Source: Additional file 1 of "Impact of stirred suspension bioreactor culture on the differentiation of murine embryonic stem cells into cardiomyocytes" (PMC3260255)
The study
The authors grow mouse embryonic stem cells (line D3-MHC-neo r, carrying a neomycin-resistance transgene for selecting cardiomyocytes with G418) as embryoid bodies in a stirred suspension bioreactor (100 rpm) or in static culture. LIF is removed, and ascorbic acid and DMSO are added from day 3 to direct the cells towards heart muscle. They then characterise the resulting cells.

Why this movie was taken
It is part of the basic description of the aggregates made in the bioreactor. It is live video microscopy of one bioreactor-derived aggregate, in a single greyscale view with no marker mentioned. The picture appears to be a monitor filmed with a separate camera: the screen edges, a brownish tint at the top and a small cross-shaped mark are visible, and the framing shifts between the first and last frames. The day of differentiation, use of G418, frame interval and scale are not given for this movie.

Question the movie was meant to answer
Does the tissue show any movement of its own, as distinct from movement of the camera, and if so, where and with what timing?

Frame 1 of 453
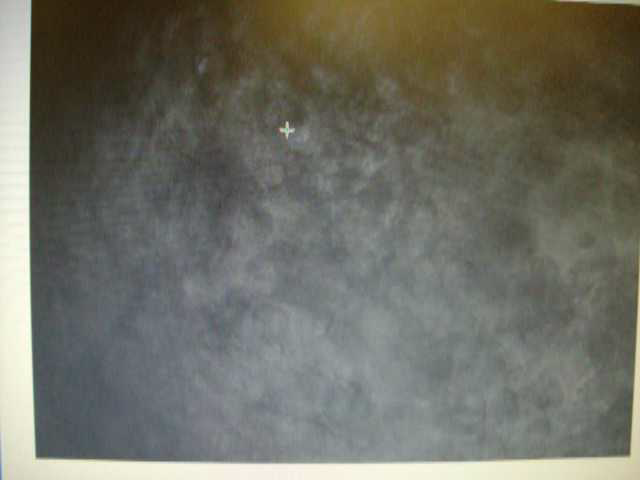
The tissue is a dense aggregate of mouse embryonic stem cell derivatives, packed so thickly that transmitted light scatters into a mottled texture of denser and more translucent patches, with few cell outlines resolved. Without LIF, cells in such embryoid bodies leave pluripotency and form mixed derivatives of the germ layers. From other work, ascorbic acid favours the cardiac path from mesoderm, and some of the resulting cardiomyocytes beat without nerves. In these immature cells, pacemaker currents and calcium cycling between the sarcoplasmic reticulum and cytosol trigger action potentials; calcium entry and release then let myosin pull on actin in the sarcomeres. Gap junctions pass the depolarisation on, so coupled cells shorten together and drag on passive neighbours.

The movie tests whether this aggregate contains such a working unit. Beating should appear as repeated, local displacement that returns to its starting position, measured against the cross and screen edges, whereas camera shake would move tissue and references together.

At this moment the aggregate is a thick, apparently continuous mass, but one frame cannot show whether it is resting or mid-contraction. The patches probably reflect differences in thickness, cell packing or focus; without a marker, none can be identified as cardiac muscle.

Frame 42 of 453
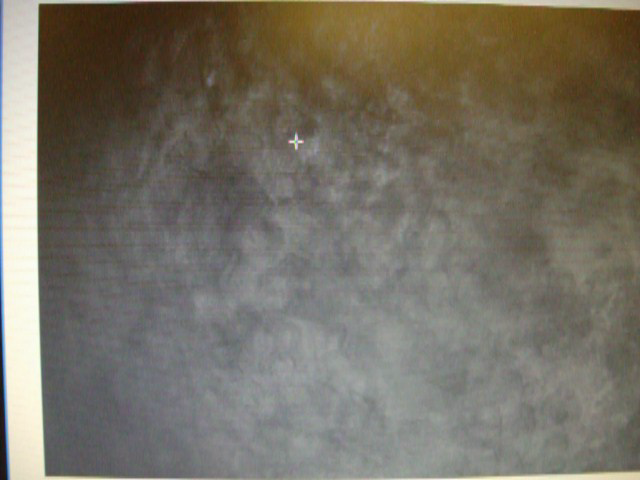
The aggregate very probably contracts three times in quick succession and then rests, which points to a beating unit inside it. The contractions peak near frames 5, 14 and 25. At each, the bright patch beside the cross and the translucent patches around it slide away and blur, the small spot near the upper edge fades, and the cross stays sharp. The tissue has returned by about frames 8, 18 and 28 and keeps its resting pattern through frame 42. The steady drift of tissue and screen together is the camera.

A departure that takes two to three frames and reverses in about as many fits coupled cardiomyocytes shortening as cytosolic calcium rises, then relaxing as calcium is pumped out and back into stores, with elastic neighbours helping to restore the shape. The displacement shrinks from the first beat to the third, at intervals of only 9 and 11 frames. One guess is that calcium stores or channels had not fully recovered. Some of the blurring may be tissue tilting through focus.

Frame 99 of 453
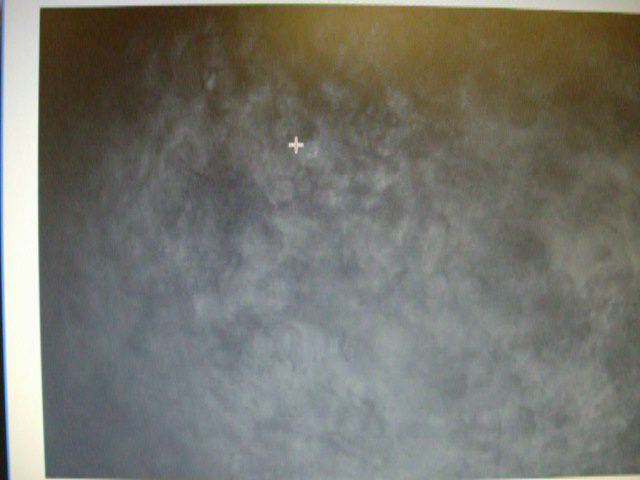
The aggregate contracts twice more, which strengthens the case for a beating unit. After resting since about frame 28, the tissue departs fully at frame 60, returns by 63, departs again at frame 75, returns by 79, and then holds its resting pattern through frame 99. Both times the bright patch beside the cross and the spot near the upper edge lose their places while the cross stays sharp.

The movement is one-sided. The tissue beside the cross, and the outer tissue beyond it on the side away from the thin dark line, shift together toward that line, by roughly 1–2% of the screen width. The tissue around the line, and the tissue between it and the nearer side edge, barely move. Shortening is therefore probably concentrated between the line and the cross, with tissue farther out dragged along, although tilt through focus could contribute.

The pause before frame 60 lasts 35 frames, yet the next beat follows after only 15. Pacemaker cells that fire in short groups and then fall silent would give this pattern; failed conduction into the tissue in view is another possibility.

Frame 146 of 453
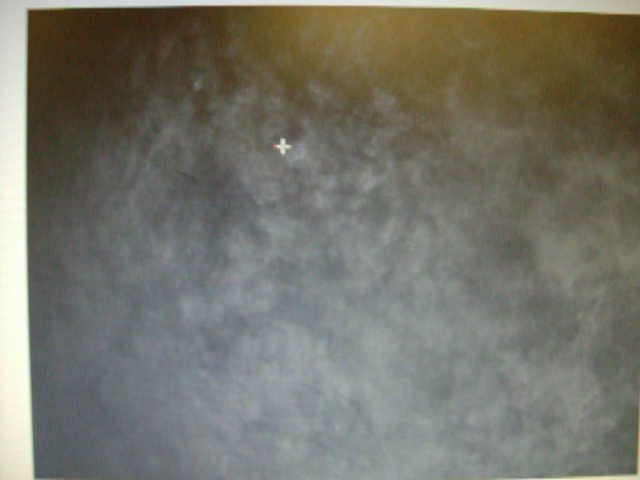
The aggregate contracts three times in a row and then rests, so its beats come in groups. The tissue departs near frames 109, 119 and 130 and is back by about 112, 122 and 133; the resting pattern then holds through frame 146. At frame 130 the bright patch beside the cross disappears from its usual place and a cluster of small rounded patches stands out nearby, although the displacement there is the smallest of the three.

The outer tissue on the side of the dark line again stays nearly still, while the opposite outer tissue moves with the region around the cross.

The group follows a 34-frame pause, but its own beats are only 10 and 11 frames apart and become weaker in turn, like the first group at frames 5, 14 and 25. In heart muscle, a longer interval before a beat allows the sarcoplasmic reticulum to refill more completely and gives a stronger contraction (PMC13526725). The same may happen here, but fewer cells joining each later beat would look alike. Without the frame interval, no beating rate in seconds can be given.

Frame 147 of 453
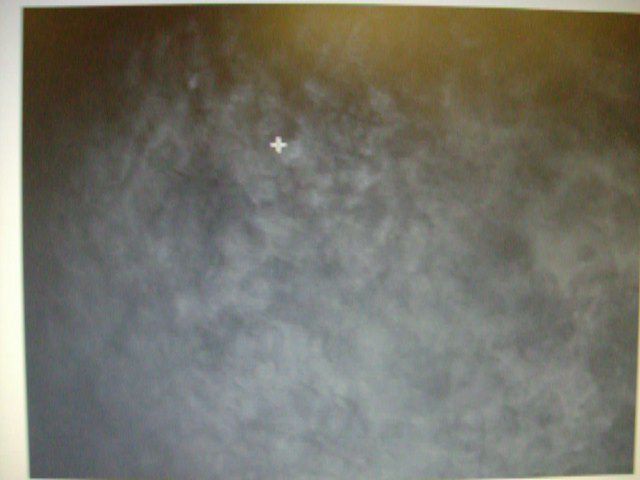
The aggregate appears to stay at rest across this single-frame step. The spot near the upper edge, the thin dark line in the tissue and the translucent patches by the cross all shift by about the same small amount as the cross and the screen edge, so this is the camera moving. The tissue landmarks keep their spacing and shapes, with no sign of the displacement seen near frames 109, 119 and 130.

The last beat peaked 17 frames ago, and the two earlier pauses between groups lasted 34–35 frames, so a quiet tissue here fits the middle of a long pause. In such cells, cytosolic calcium would by then be low, with cross-bridges largely released, while pacemaker currents slowly depolarise the membrane toward the next action potential. None of that is visible here.

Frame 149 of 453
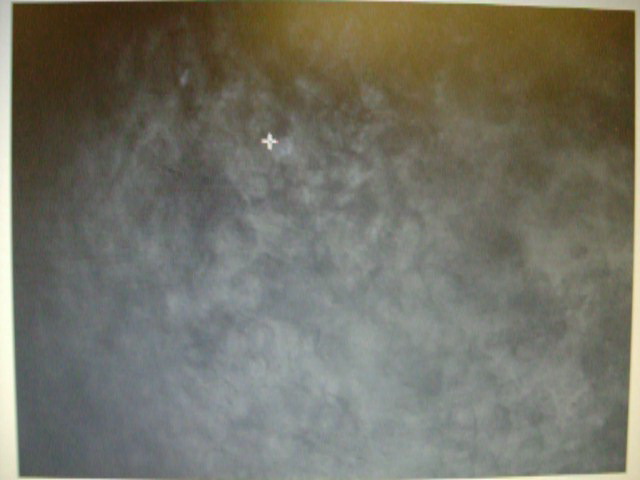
The aggregate still appears relaxed, with no contraction starting over these two frame steps. The spot near the upper edge, the thin dark line and the translucent patch beside the cross all move with the cross and the screen edge, to within a small margin that the filming could account for. The patches around the cross also keep their shapes, whereas they slid and blurred near frames 109, 119 and 130.

The quiet spell now runs from about frame 133 through frame 149. That is consistent with a pause between groups of beats, when coupled cardiomyocytes would probably have low cytosolic calcium and little active tension while their elastic neighbours hold the resting shape. It also shows that camera motion alone, here the fastest so far, leaves the tissue pattern intact, so the earlier changes are harder to dismiss as shake.

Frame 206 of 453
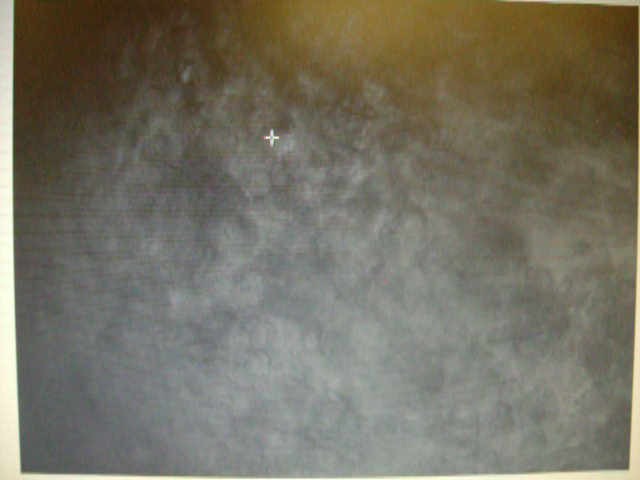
The aggregate contracts fully twice, near frames 165 and 183, and then rests through frame 206. At both peaks the bright patch beside the cross is displaced and the surrounding patches blur, while the cross stays sharp; the tissue is back by about frames 168 and 187. The outer tissue beyond the cross again shifts toward the dark line, and the tissue around that line stays almost still, so the same region is probably shortening each time. The streaks across the outer tissue around frames 181 and 206 come from filming the monitor, not from tissue movement.

The beat at 165 ends a 35-frame pause, close to the 35 and 34 frames before the groups that began at 60 and 109. The second beat follows 18 frames later and is nearly as large as the first, so the calcium stores had probably recovered enough for a full contraction.

The tissue thus keeps alternating short intervals with long pauses of similar length. This could reflect a slow recovery of the pacemaker cells after each group, or blocked conduction of some beats; in mouse stem-cell-derived cardiomyocytes, calcium release and exchange and the pacemaker current all influence firing (PMC6042741).

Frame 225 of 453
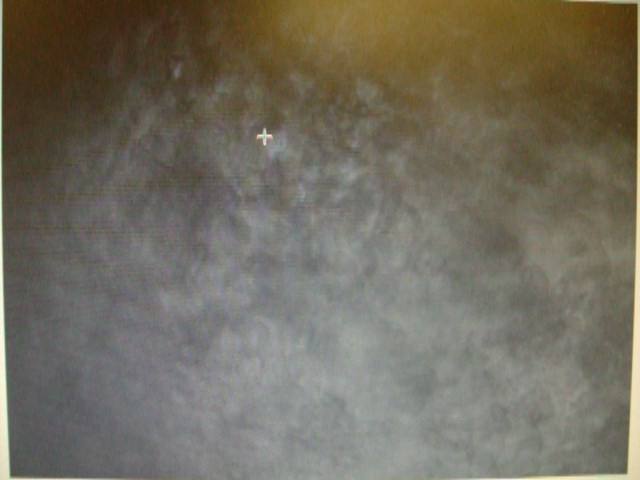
The aggregate beats once in this interval, and its phases can be followed. The tissue rests through frame 214. At frame 215 the bright patch beside the cross starts to slide, the displacement is greatest at 217, and by 219 the tissue is already on its way back, with a cluster of small rounded patches standing out near the cross. The resting pattern returns at about frame 221 and holds at 225, so the whole cycle takes about six frames, with two to three frames of shortening and about four of relaxation.

This probably reflects coupled cells shortening quickly as calcium rises, then relaxing as calcium is removed and stretched neighbours recoil. The cluster may be deeper tissue lifted into focus.

The spot near the upper edge departs furthest about one frame before the tissue around the cross, as it does in the earlier strong beats. This could mean that excitation or pull starts on that side, or only that the two regions travel along different paths. The pause since frame 183 is 34 frames, again close to the other long pauses.

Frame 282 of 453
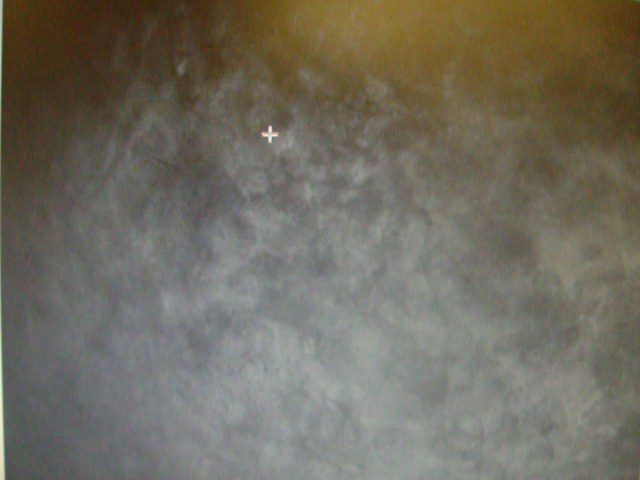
The aggregate contracts twice more, peaking near frames 234 and 265, and returns to its resting shape after each. At frame 235 the bright patch beside the cross is displaced and a cluster of small rounded patches stands out nearby; the familiar pattern is back by about 237. At frame 263 the next contraction is starting, the patches below the cross are drawn into blurred bands, and the tissue has recovered by about 268 and holds at 282. The cross stays sharp throughout.

The outer tissue on the side away from the dark line shifts toward the cross at both beats. The disturbance therefore reaches well beyond the cross region, probably because the contracting cells drag on passive neighbours, although tilt of the whole aggregate could add to it.

The beat at 234 comes only 17 frames after 217 and is smaller, whereas the beat at 265 follows a 31-frame pause and is full. Incomplete calcium refilling after short intervals is a likely reason, but the tissue at 183 contracted almost fully after 18 frames, so interval alone does not set the strength.

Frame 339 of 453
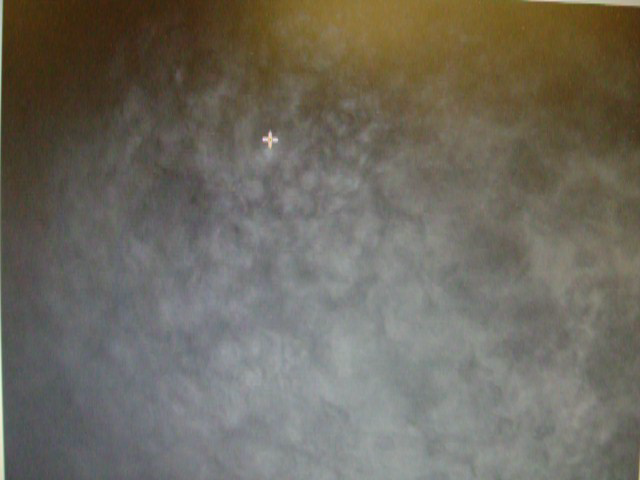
The aggregate contracts three times: fully near frame 297, weakly near 313, and again strongly by 339, with relaxed tissue between. At 297 the bright patch beside the cross is displaced and the spot near the upper edge fades, and the tissue is back by about 300. At 311 the spot dims as the smaller beat begins; it peaks at 313 and is over by about 316. At 339 the spot fades, the patch beside the cross has left its usual place and the cluster of small rounded patches returns. Recovery has not yet been seen.

The recurring pattern suggests the same coupled cells pull the tissue along the same path each time, with the outer tissue beyond the cross following and the tissue by the dark line nearly still.

The beat at 297 follows a 32-frame pause, the weak one comes 16 frames later, and the next after about 26. Short intervals and long pauses therefore continue to alternate, and a small beat again follows a short interval, which fits incomplete recovery of calcium release or excitability.

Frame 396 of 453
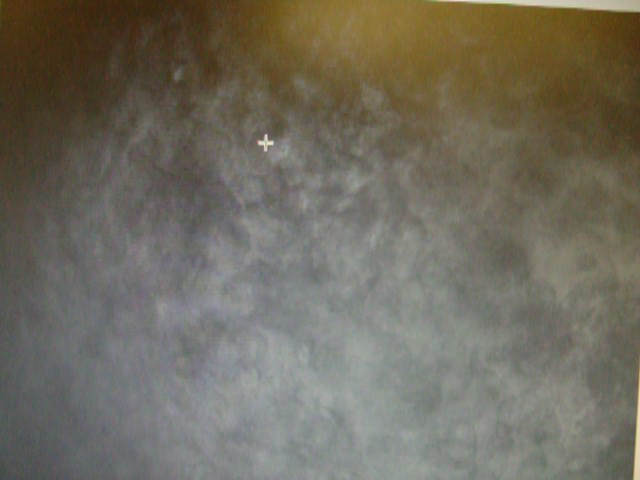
The aggregate completes the contraction caught at frame 339 and contracts fully twice more, near frames 355 and 388, relaxing each time. The first contraction is greatest at about frame 340 and over by 343, so recovery from the peak takes only about three frames. At 355 the bright patch beside the cross is displaced again, and the softer texture at 358 is the end of that beat. At 387 the spot fades and the patches below the cross smear into bands while the cross stays sharp; the resting pattern has returned by about 391.

The tissue is relaxed at every moment between about frames 359 and 384. This is a real pause, in which cytosolic calcium is probably low and pacemaker cells are depolarising again.

The beats are about 15 and 33 frames apart, so a short interval is again followed by a long pause. The beat at 355 is strong despite its short interval, unlike the weak one at 313 after 16 frames, so something besides the interval, perhaps how many coupled cells take part, also sets the strength.

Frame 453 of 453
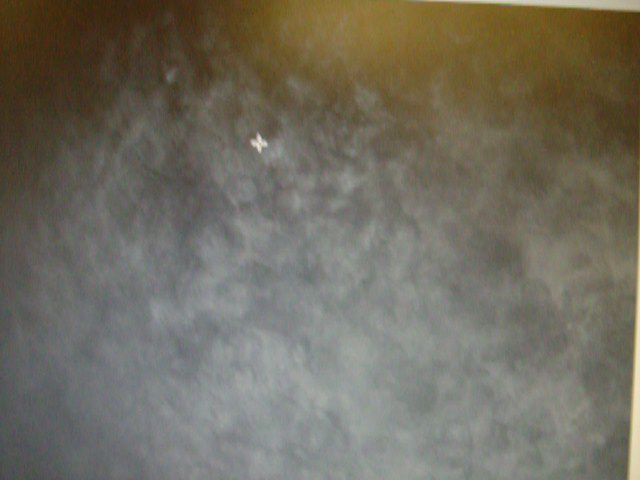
The aggregate keeps beating to the end: it contracts fully near frame 420 and more weakly near 437, with rest between. At 420 the bright patch beside the cross is displaced, the spot near the upper edge fades and the outer tissue beyond the cross shifts toward the dark line, all back by about 424. At 437 the same path is followed over about half the distance, and the tissue is at rest from about 439 to 453. At 453 the cross itself is doubled, so the softer tissue there is camera shake.

The intervals are 32 frames, then 17, repeating the pattern of a long pause followed by a closely coupled second beat. The smaller second beat again fits incomplete recovery of calcium stores or excitability after a short interval.

Overall, the tissue moves on its own in repeated, reversible contractions lasting about six frames, in ones, twos and threes separated by pauses of roughly 27–35 frames. Coupled cardiomyocytes are the likely cause, though their identity and exact location remain unproven.

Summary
The aggregate is a thick mass of mouse embryonic stem cell derivatives that probably contains a group of coupled, spontaneously beating cardiomyocytes. In such cells, calcium cycling and pacemaker currents trigger action potentials (PMC6042741), gap junctions spread them, and rising cytosolic calcium lets sarcomeres shorten. Calcium removal and elastic recoil then restore the tissue's shape. The movie shows only the mechanical result.

Followed frame by frame against the cross, the tissue deforms and recovers twenty times, peaking near frames 5, 14, 25, 60, 75, 109, 119, 130, 165, 183, 217, 234, 265, 297, 313, 340, 355, 388, 420 and 437. Each cycle lasts about six frames, with two to three of shortening and three to four of recovery. Between beats the tissue rests, for example at 133–149, 187–206 and 359–384. It returns to nearly the same pattern each time, so the deformation is reversible. Without the frame interval, none of this converts to seconds.

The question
Yes, the tissue moves on its own. At each beat it is displaced relative to the sharp cross, and the camera moves no faster during beats than between them. At 146–149, by contrast, tissue, cross and screen edge shift together while the tissue pattern stays intact, which is camera motion. The tissue beside the cross and the outer tissue beyond it shift toward the thin dark line by roughly 1–2% of the screen width in strong beats. Tissue around that line hardly moves. Shortening is therefore probably concentrated between the line and the cross, although tilt through focus prevents exact mapping. Timing is repeated but not evenly spaced: beats come singly or in groups of two or three, 9–18 frames apart, separated by pauses of 27–35 frames. Cardiomyocyte beating is the likely cause, not proven here.

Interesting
First, the pauses between groups are similar in length, at 31–35 frames in all but one case (about 27). Pacemaker cells may fire in short groups and then recover, or some beats may fail to reach the tissue in view. My confidence is high in the pattern and low in the cause. Voltage imaging of the whole aggregate, to look for electrical beats without movement, would separate these.

Second, every beat after a long pause is full, while beats after short intervals range from nearly full (75, 183, 355) to weak (25, 130, 313, 437), and both triplets weaken from beat to beat. In heart muscle, longer intervals let calcium stores refill and strengthen the next beat (PMC13526725). Fewer cells joining in would look similar. My confidence is moderate. Pacing at set intervals with a calcium dye would test it.

Third, in strong beats the spot near the upper edge departs furthest about one frame before the tissue around the cross. Excitation may start on that side, or the regions may only follow different paths through focus. My confidence is low. Fast calcium imaging at several depths, then cardiac troponin T staining of the same aggregate, would locate the muscle and the starting site.

